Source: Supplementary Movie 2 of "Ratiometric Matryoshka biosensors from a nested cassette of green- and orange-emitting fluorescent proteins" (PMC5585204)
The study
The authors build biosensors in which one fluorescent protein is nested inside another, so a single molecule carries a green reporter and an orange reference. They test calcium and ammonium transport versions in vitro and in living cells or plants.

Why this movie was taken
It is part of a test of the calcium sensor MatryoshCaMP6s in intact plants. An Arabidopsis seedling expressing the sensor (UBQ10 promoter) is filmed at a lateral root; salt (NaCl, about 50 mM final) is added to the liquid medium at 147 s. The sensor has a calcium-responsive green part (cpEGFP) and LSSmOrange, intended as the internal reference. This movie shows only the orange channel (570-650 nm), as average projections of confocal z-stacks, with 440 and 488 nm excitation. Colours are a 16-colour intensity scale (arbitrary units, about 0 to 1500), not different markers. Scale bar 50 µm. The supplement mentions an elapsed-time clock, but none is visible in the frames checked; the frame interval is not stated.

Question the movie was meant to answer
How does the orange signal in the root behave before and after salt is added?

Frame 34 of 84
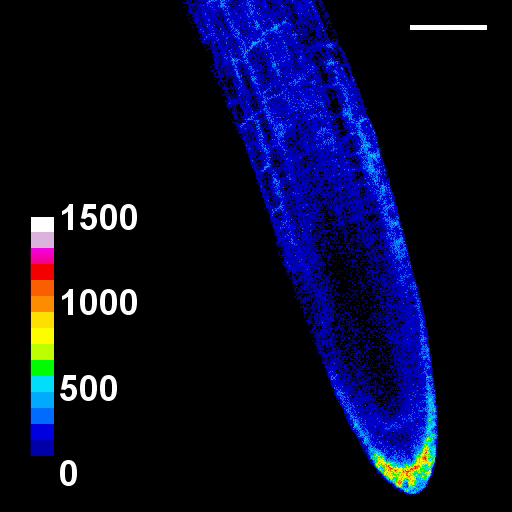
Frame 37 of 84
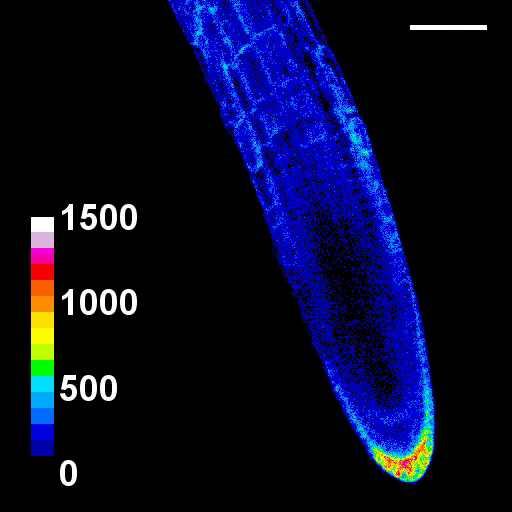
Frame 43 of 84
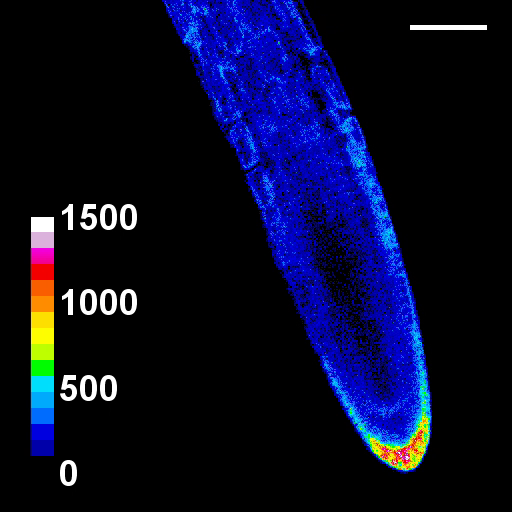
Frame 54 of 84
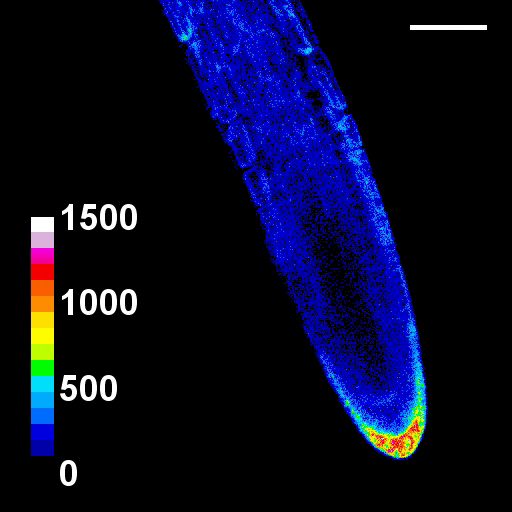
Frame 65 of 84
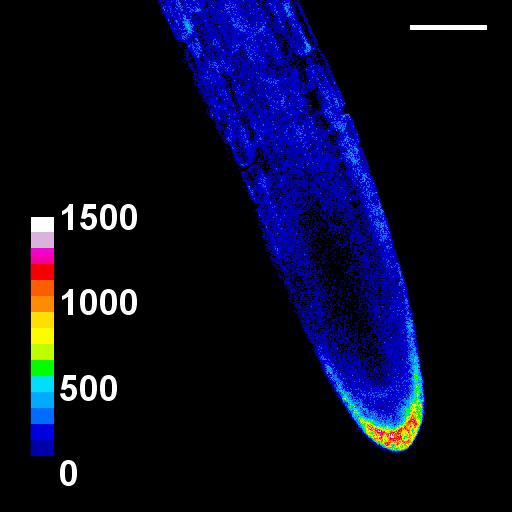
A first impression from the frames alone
The intended reference channel carries a delayed, region-by-region copy of the calcium response. LSSmOrange has no calcium switch, yet after salt the orange signal rises first in the older flanks, then in the cap (clearly more high-value pixels in frames 36-43 than before), then in the dim core. My notes measured rises of about 12-18% in flanks and cap and nearly 30% in the core, following the matching green channel at roughly a tenth of its size. Uniform bleaching, synthesis or concentration would not give this order. Optical spillover of cpEGFP is the likeliest cause (inference). Energy transfer or calcium-linked coupling between the nested proteins remains possible, and either would bias the ratio.

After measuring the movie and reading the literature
Green calcium light leaks into orange reference channel
In this one root, the supposedly steady orange light rises and falls region by region with the green calcium signal at about a tenth of its size, most likely because green light spills into the orange detector, as the authors themselves reported.

What is untested comes first. No root carrying only the orange or only the green protein was filmed, so these movies show coupling between channels but cannot by themselves prove its optical cause. All five movies show one root.

Salt makes calcium rise in root cells, and the green half of this sensor brightens with it. The orange half should stay steady. The first reader saw orange rise in the older flanks, then the cap, then the meristem core.

The pixels confirm this in 5 of 6 regions. Orange rose 12% in the older flanks (peak frame 37), 19% in the cap (40), 21% beside the cap (40), 19% in the young flanks (44) and 31% in the dim core (46), each within one frame of its own green peak. In the inner older tissue it rose only 2% and peaked seven frames before green. Orange followed green with a slope of 0.05-0.15 in 56 of 64 unsaturated blocks; 7 blocks, all near the base, fell below this and 1 above. In the 45 blocks with measurable onsets the lag is near zero. "Delayed" therefore describes the spread between regions, not orange trailing green.

The most telling test is one event before salt. A small cap spot doubled its green signal around frames 18-24. Orange rose there by 0.099 +/- 0.015 of the green change, more than at any of 49 comparison positions, with drift under half a pixel. Salt or movement cannot explain that event. Spillover can, and its size matches the authors' in vitro factor.

Energy transfer would look the same in time. The published titrations show no evident orange peak growing with calcium at 485 nm excitation, where it should show best, so it is unlikely rather than excluded.

Evidence against a simple story: early in the response the slope across blocks was only 0.038, basal tissue departs, residuals after unmixing are large, and orange looked flat in HEK cells at 440 nm. Movement, dim pixels and a low starting green may explain these, but that is inference.

The paper already reports the orange rise, plots it in Fig. 3b and attributes it to bleed-through. Regional order and slopes are additional description. The plant ratio also appears uncorrected: 1.90-fold in my uncorrected data against about 1.87 published, and 2.25 after removing 10% of green. That remains an inference from a 16-level display.

Verdict: real, plausibly explained by the first reader, and essentially in the source paper.

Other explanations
1. Energy transfer from cpEGFP to LSSmOrange or chromophore coupling, about 5% as a substantial part. For: it too would follow green without lag, so the movies cannot separate it. Against: no evident sensitised orange peak in the 485 or 440 nm titrations (by eye), and the authors report little spectral overlap.
2. Sensor concentration by shrinkage, or movement and focus, about 5% as main cause; likely contributors locally. For: movement starts at frames 34-35; cap orange ends +9% and older flanks -19%; basal blocks depart. Against: the flank and core rises reverse while the root stays retracted, 5 of 6 regions peak with their own green, and the pre-salt spot has the same slope.
3. Display artefact (16 levels, saturation), under 2% as whole cause. It distorts the cap slope (0.152) and core percentage, not the order.
4. pH: low; the authors argue acidification would dim the signal, but the non-responsive plant control requested by a reviewer was not found.
5. Autofluorescence: low; the sensor-free control is dark.

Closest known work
PMC5585204 (source, opened) is the nearest: same root, explanation and factor. What remains is descriptive: the regional order, the block slopes and one pre-salt cap event.
PMC8718611 (CGf, mCherry-GCaMP6f in Arabidopsis; opened at passages on mCherry and crosstalk): also GCaMP with a red reference, but excited separately at 572 nm on the main microscope; no matching effect in the passages read.
PMC8322158 (Twitch-GR/NR; abstract only): a related green-red calcium sensor of different arrangement.
PMC4575167 (GCaMP green-to-red photoconversion; abstract only): another possible source of calcium-responsive red light, not tested here.
PMC7503278 (GCaMP3 cell-type imaging in Arabidopsis roots; abstract only): relevant to regional root calcium; no orange reference described.

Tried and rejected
Rejected: orange lagging green (45 of 64 blocks measurable, median lag near zero).
Rejected as sole cause: shrinkage or movement (1 pre-salt event).
Unreliable: block unmixing residuals, because tissue slides between blocks. Two pre-salt windows compared as a null gave slope 0.086 (r 0.53), so that was no true null, though it fits coupling that is always on.
Invalid then repeated: the first drift check returned zero everywhere; with the overlays cropped away and a known-shift control it worked.
Corrected from my first version: not every region peaks with its own green; 5 of 6 do.

